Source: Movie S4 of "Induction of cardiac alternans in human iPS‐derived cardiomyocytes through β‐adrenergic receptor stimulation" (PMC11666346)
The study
The authors grow cardiomyocytes from human induced pluripotent stem cells (line 201B7), make them into cell sheet tissues on fibrin gel, and test how β-adrenergic stimulation, other drugs and culture conditions affect their contraction and calcium.

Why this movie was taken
It is the after-drug half of a pair (Movie S3 is before), showing a cardiac cell sheet tissue at higher magnification after isoproterenol, a β-adrenergic receptor agonist. The dose is 1 µM elsewhere in the paper; it and the time since exposure are not given for this movie. Green is a calcium-sensitive dye (EarlyTox kit), brighter when calcium rises. Single-panel confocal view, 20x objective, 488 nm excitation. Methods state a frame every 50 ms for 30 s; the printed clock runs from 0 to 12 s, and many frames in the file are repeats. Scale bar 50 µm. Whether a contraction blocker was added, as in the well-plate imaging, is not stated.

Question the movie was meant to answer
How does the calcium signal in individual cells of the tissue behave over time after isoproterenol?

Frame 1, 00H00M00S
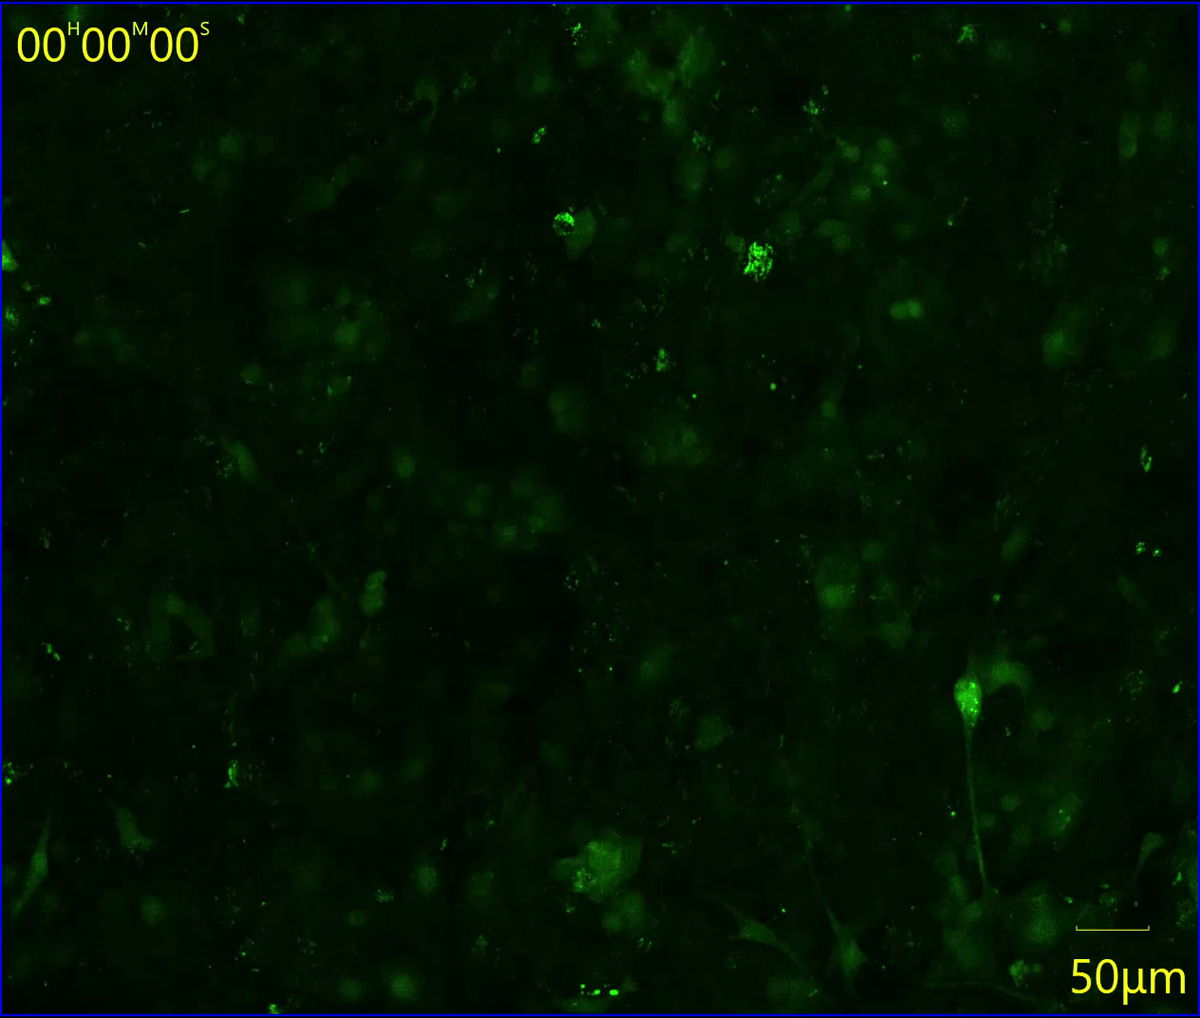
The tissue is a sheet of human iPSC-derived cardiomyocytes, probably with some non-muscle cells among them. In working cardiomyocytes, each action potential opens L-type channels, the calcium that enters triggers ryanodine receptors to release more from the sarcoplasmic reticulum, and SERCA and the sodium-calcium exchanger then clear it. Gap junctions pass the excitation from cell to cell, so a well-coupled sheet should flash almost as one. Isoproterenol acts through β-adrenergic receptors, cAMP and PKA, which in other cardiac preparations speeds pacemaking, enlarges calcium entry and release, and hastens reuptake through phospholamban. The movie tests whether individual cells show such rhythmic, coordinated transients after the drug.

At this moment most cells hold little cytosolic calcium: their bodies are faint and the sheet has no shared glow, as expected between beats, although one frame cannot distinguish diastole from quiescence or weak dye loading. A few cells stand apart. One rounded cell with a long, thin process is bright throughout its body, and its shape suggests a non-myocyte, though the dye cannot identify it. Elsewhere, intensely bright granular clusters probably reflect dye trapped in organelles or in damaged cells rather than a calcium transient; if so, they should stay constant while living myocytes cycle.

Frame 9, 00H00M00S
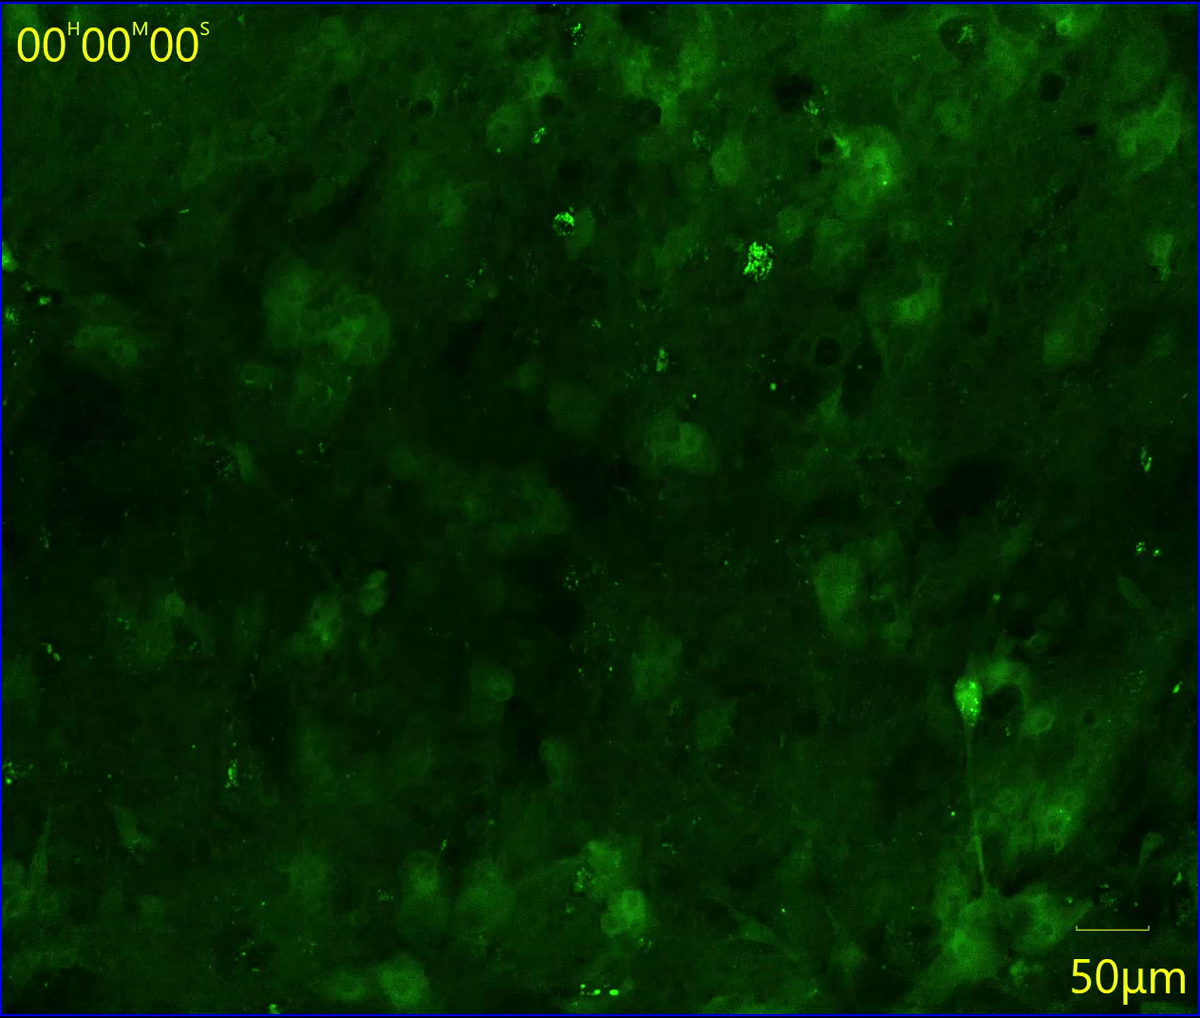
The cardiomyocytes have fired together: cytosolic calcium rises across almost the whole sheet in one step, after several frames in which it stayed low. This settles the earlier doubt, since the faint cells were mostly loaded and between beats. Such a sudden, tissue-wide rise fits an action potential passing through gap junctions and triggering sarcoplasmic reticulum release in each cell; no wavefront is resolved, so the starting site is unknown. The response is uneven, with some cell groups brighter than others, which could reflect dye loading, depth or transient size.

Before the flash, small rounded spots, some paired, were fading slightly. They may be nuclei, where calcium often falls more slowly than in the cytosol; around one pair, a broader cell body now lights up.

The granular clusters stay constant, supporting trapped dye. The cell with the long process and several spindle-shaped cells do not join the rise, consistent with uncoupled non-myocytes. Dark round gaps probably mark unresponsive or unloaded cells, or vacuoles. One beat cannot show isoproterenol's effect.

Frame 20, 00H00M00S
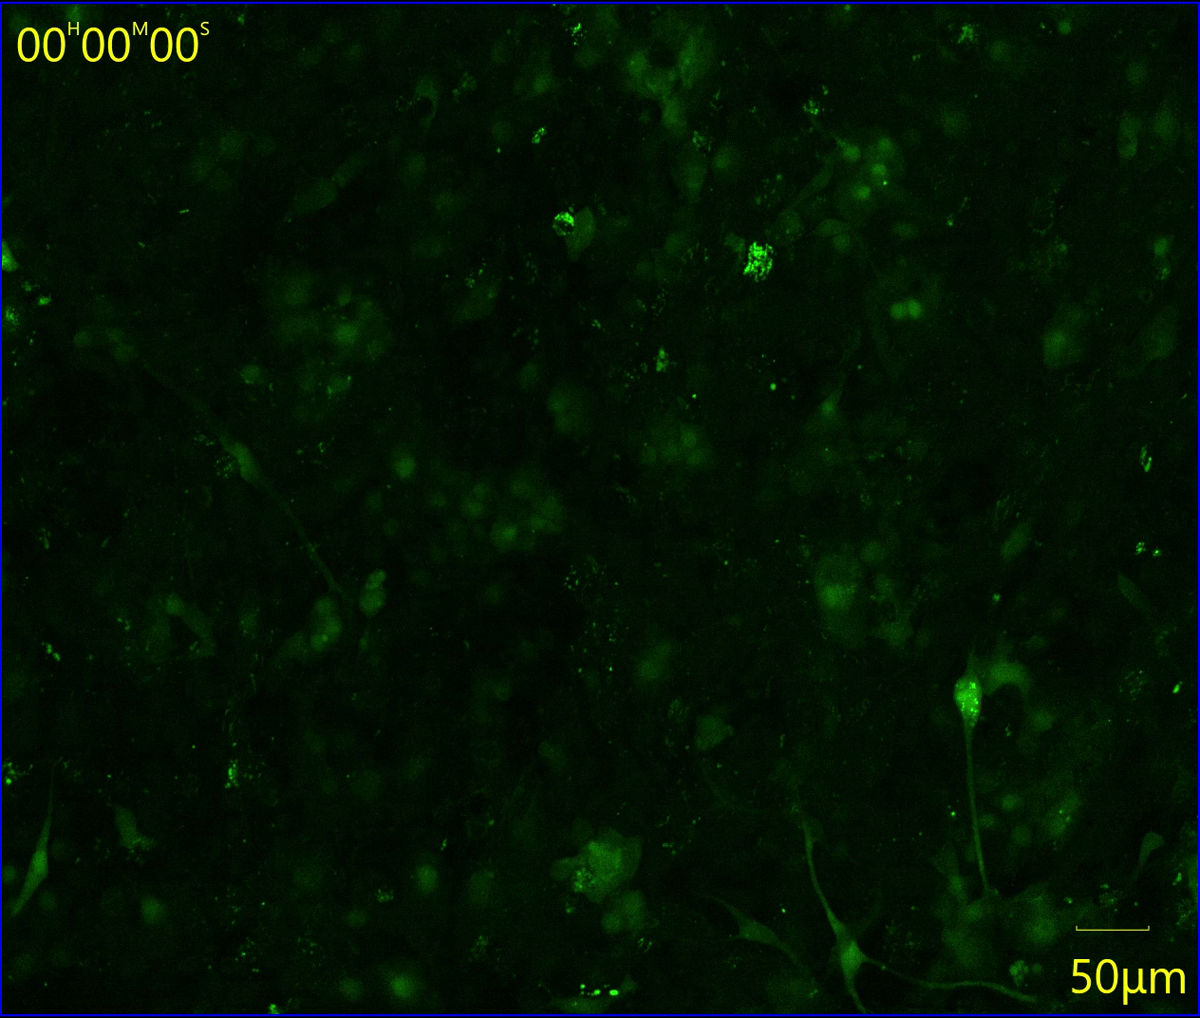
The cardiomyocytes complete one calcium transient and return toward diastole, all before the printed clock reaches one second. Cytosolic calcium peaks just after the first step, drops by about half to a plateau of roughly a quarter second, then falls steeply and nearly together across the sheet. The plateau probably marks a long action potential, with L-type entry balancing clearance; once it ends, SERCA refilling the sarcoplasmic reticulum and the exchanger dominate. Only a fifth of the rise remains 0.4 s after the peak, against about 0.8 s in a separate field filmed before the drug. That fits isoproterenol hastening reuptake through phospholamban and shortening the action potential, but does not separate them.

As cell bodies dim, rounded spots stay lit inside them. In one angular cell, a pair persists after its cytoplasm has almost vanished, supporting slowly clearing nuclei in a probably binucleate myocyte.

I was wrong that the slender cells all ignored the beat. The lower-left spindle cell brightens for about 0.4 s after onset, and a multipolar cell with long branches is still rising as the myocytes plateau and clear. Steady, almost motionless granular clusters make a delayed calcium rise likelier than a focus shift.

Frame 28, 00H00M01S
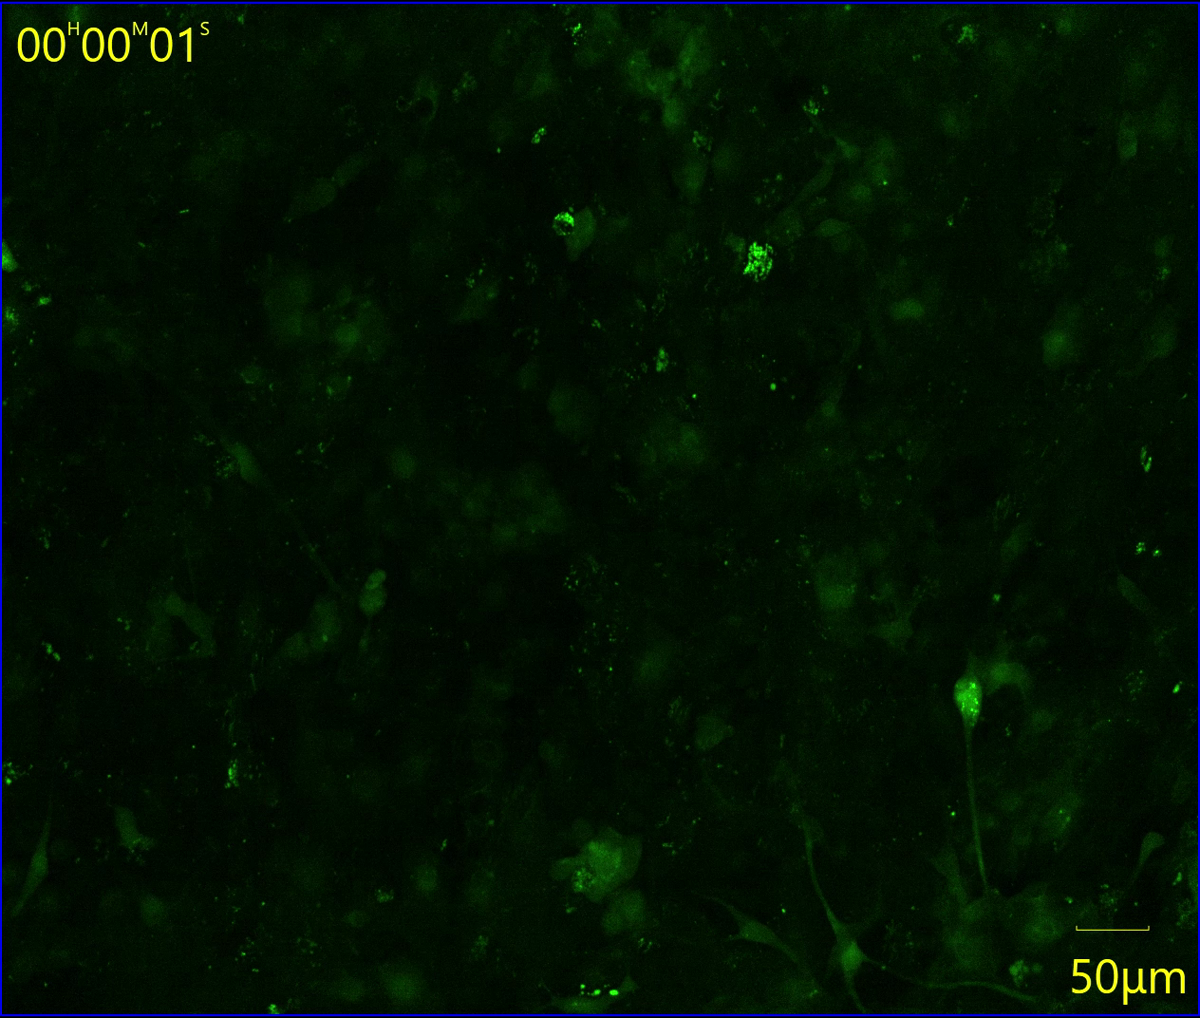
The cardiomyocytes are in diastole, and the last calcium of the beat is draining from their probable nuclei. The rounded spots fade gradually over several frames, with no second beat, until most barely stand out from their cell bodies; the bright pair sinks into one dim patch. This slow tail after the steep cytosolic fall fits what is known from other cardiomyocytes: SERCA does not pump from the nucleoplasm, so nuclear calcium must largely leave through nuclear pores before it is cleared.

The slender cells also lose signal slowly. The long spindle cell's processes nearly disappear, and the multipolar cell dims while keeping its outline and position. That favours a real, slower calcium transient over a focus shift, though slow mechanical relaxation could contribute. They may receive excitation from neighbouring myocytes or respond to their contraction; the movie cannot tell which.

The rounded cell with one process stays bright, so it does not follow this decay, and the granular clusters hold steady, as expected for trapped dye.

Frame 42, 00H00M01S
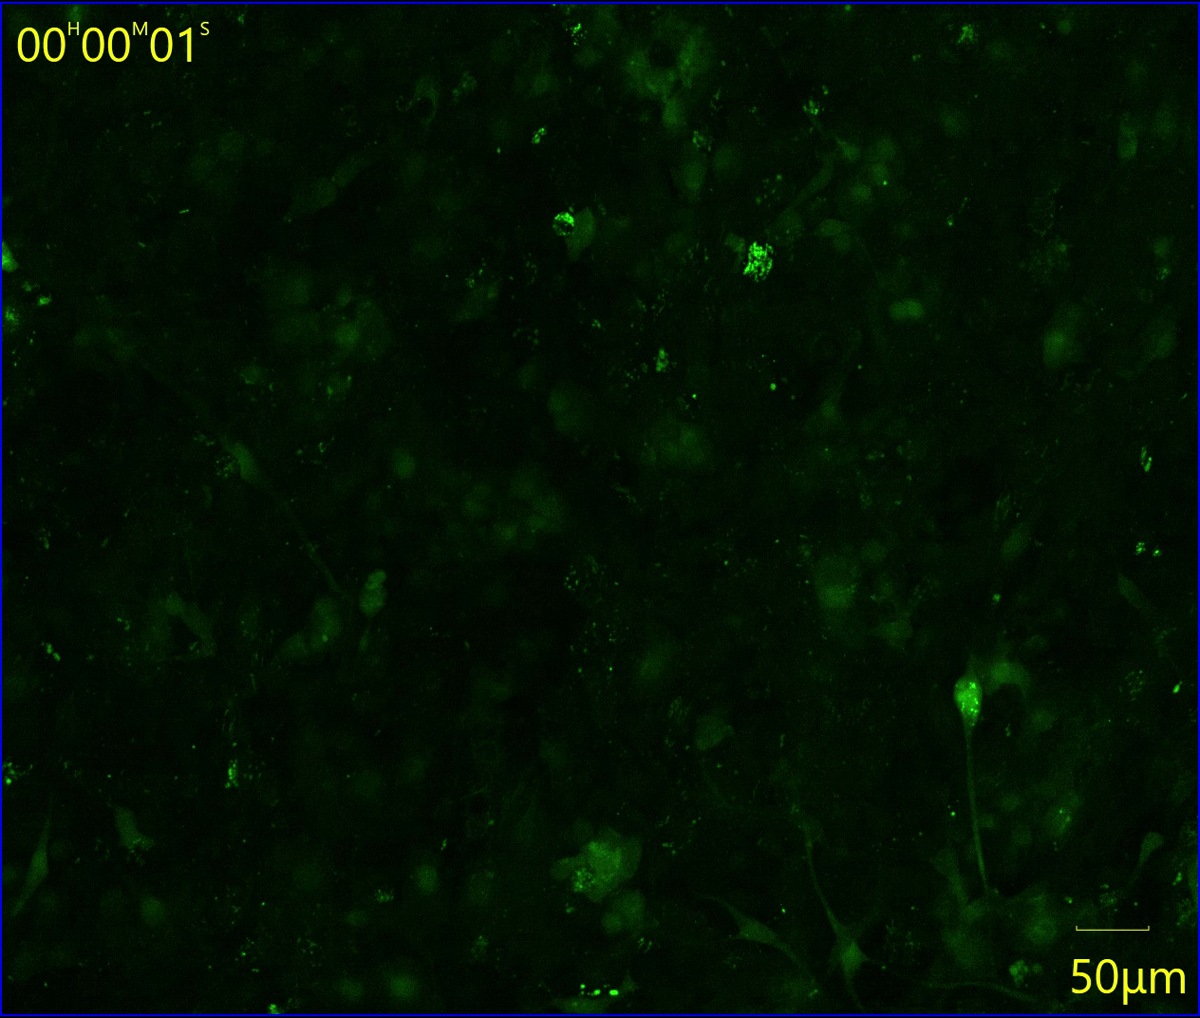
The cardiomyocytes complete a second beat, and it differs in form from the first. Calcium rises together across the tissue to about 1.5 times the earlier height above diastole, then falls without a plateau, so the transient lasts roughly half as long. A larger sarcoplasmic reticulum release that inactivates L-type channels sooner could explain a tall, brief beat, but calcium alone does not report the action potential. The onset comes 0.99 s after the first, against about 2.05 s between beats in a separate field filmed before the drug. This fits β-adrenergic pacemaker acceleration, although one interval cannot establish regularity.

The angular myocyte lights up throughout, then keeps its paired spots after its cytoplasm clears. Clustered myocytes likewise leave rounded spots that fade slowly. This strengthens the reading of slow nuclear clearance after SERCA and the exchanger have lowered cytosolic calcium.

The lower-left spindle cell brightens again with the beat, while the multipolar cell shows no fresh late rise and keeps dimming. Small granules near the bottom of the tissue shift by about a micrometre at the peak and return at once, so a weak contraction remains. The granular clusters otherwise stay steady, consistent with trapped dye.

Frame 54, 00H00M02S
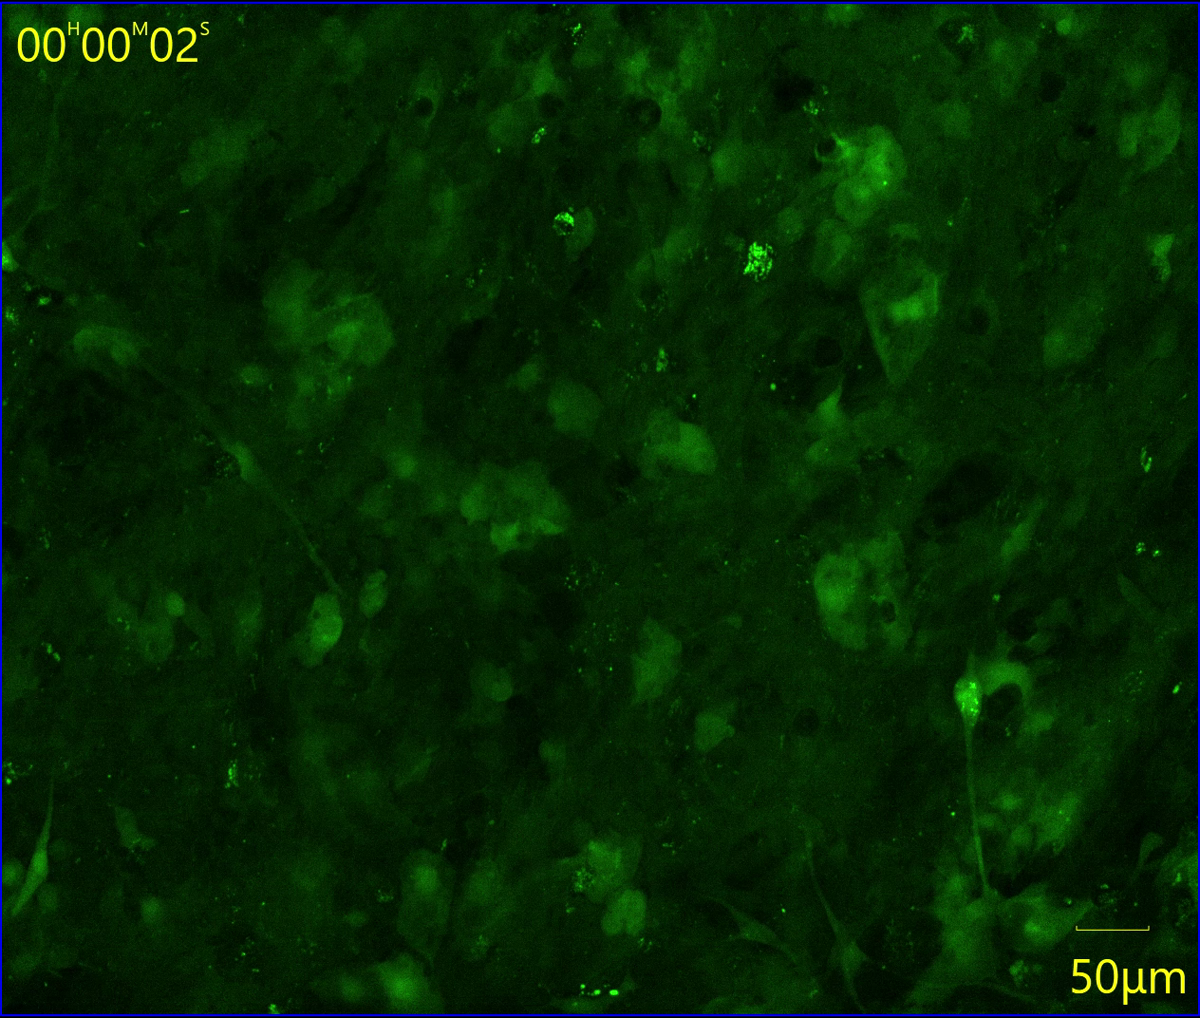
The cardiomyocytes fire a third beat, and it is still under way. Calcium again rises across the sheet with no resolved wavefront, so coupling still looks strong enough for nearly synchronous firing. The beat repeats the form of the first: its peak is lower than the second beat's and gives way to a plateau. Low and long, tall and brief, then low and long suggests alternans, although three beats are few. Their intervals are 0.99 and 0.93 s, about twice the rate in a separate field filmed before the drug, as expected of β-adrenergic stimulation.

Cytosolic calcium drops quickly from the peak, then lingers. Release has probably largely ended while clearance by SERCA and the exchanger competes with entry during a long action potential. The surrounding sheet dims more than several rounded myocytes and clusters, so recovery may differ between cells. In the angular myocyte, both the cytoplasm and the probable nuclei remain raised.

The spindle cell at the tissue's lower left brightens steadily through the plateau, later than the myocytes. The multipolar cell has begun only a weak rise, so the slender cells do not respond alike. Some granular clusters lie in dark gaps that stay unlit, supporting trapped dye in non-participating or damaged cells.

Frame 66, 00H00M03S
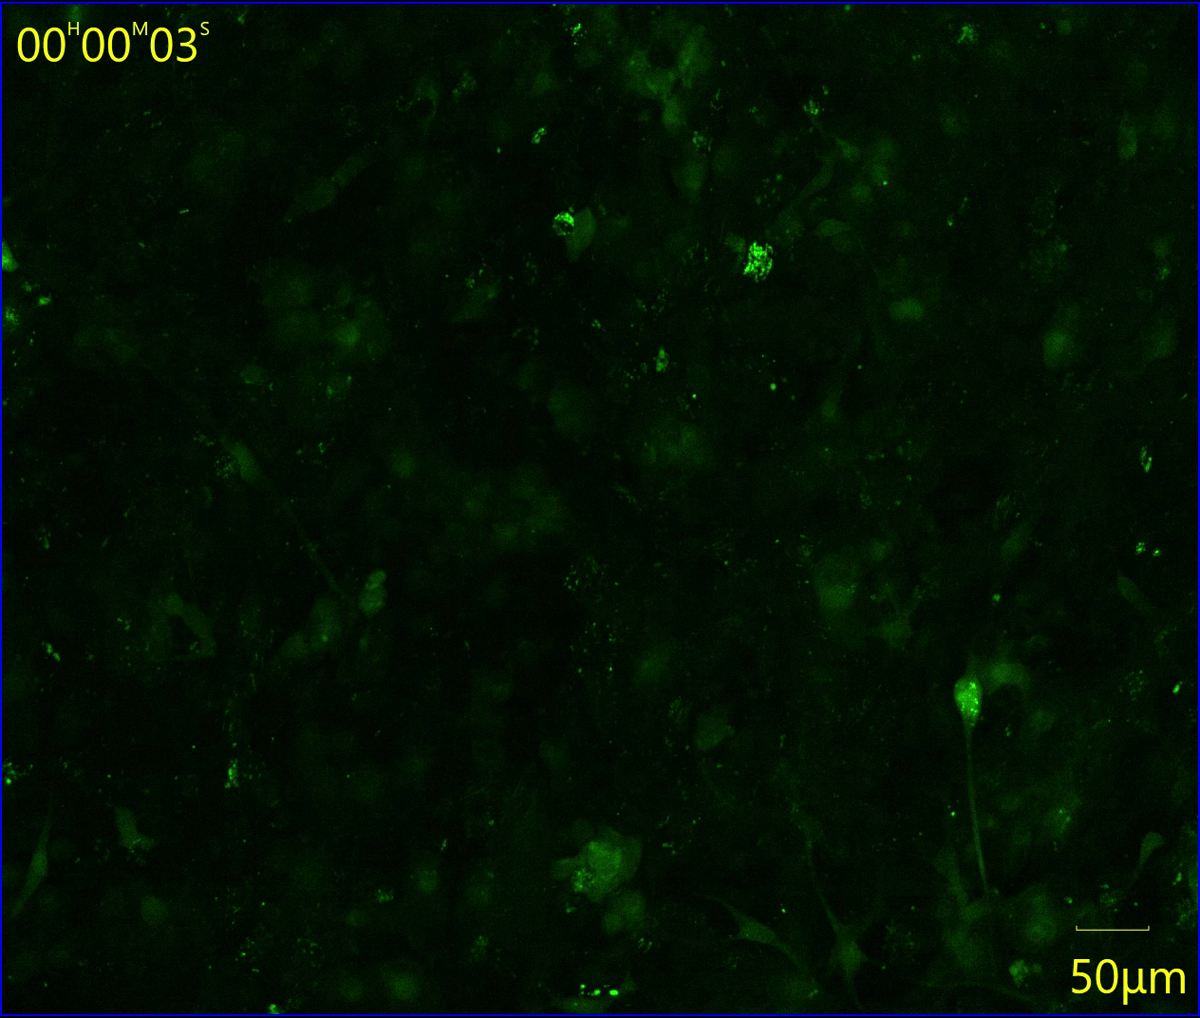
The cardiomyocytes clear the third calcium transient and settle back into diastole, with no fourth beat by the time the clock reaches three seconds. The intermediate level gives way to a steep, sheet-wide fall, then a much slower tail, as expected if SERCA and the exchanger remove most cytosolic calcium before the nuclei catch up. The angular myocyte again shows this order: its cytoplasm fades first, its paired probable nuclei stand out briefly, then sink into one dim patch. Clustered myocytes also pass through a stage of rounded spots.

One cell group near the bottom of the tissue stays raised while its lobed neighbour dims, perhaps from slow clearance, higher resting calcium or heavier dye loading.

The lower-left spindle cell dims with the beat, while the multipolar cell barely changes. Several slender cells emerge near the upper myocytes as these darken, probably unmasked by the falling glow or brought into focus by relaxation rather than newly active. The granular clusters hold steady.

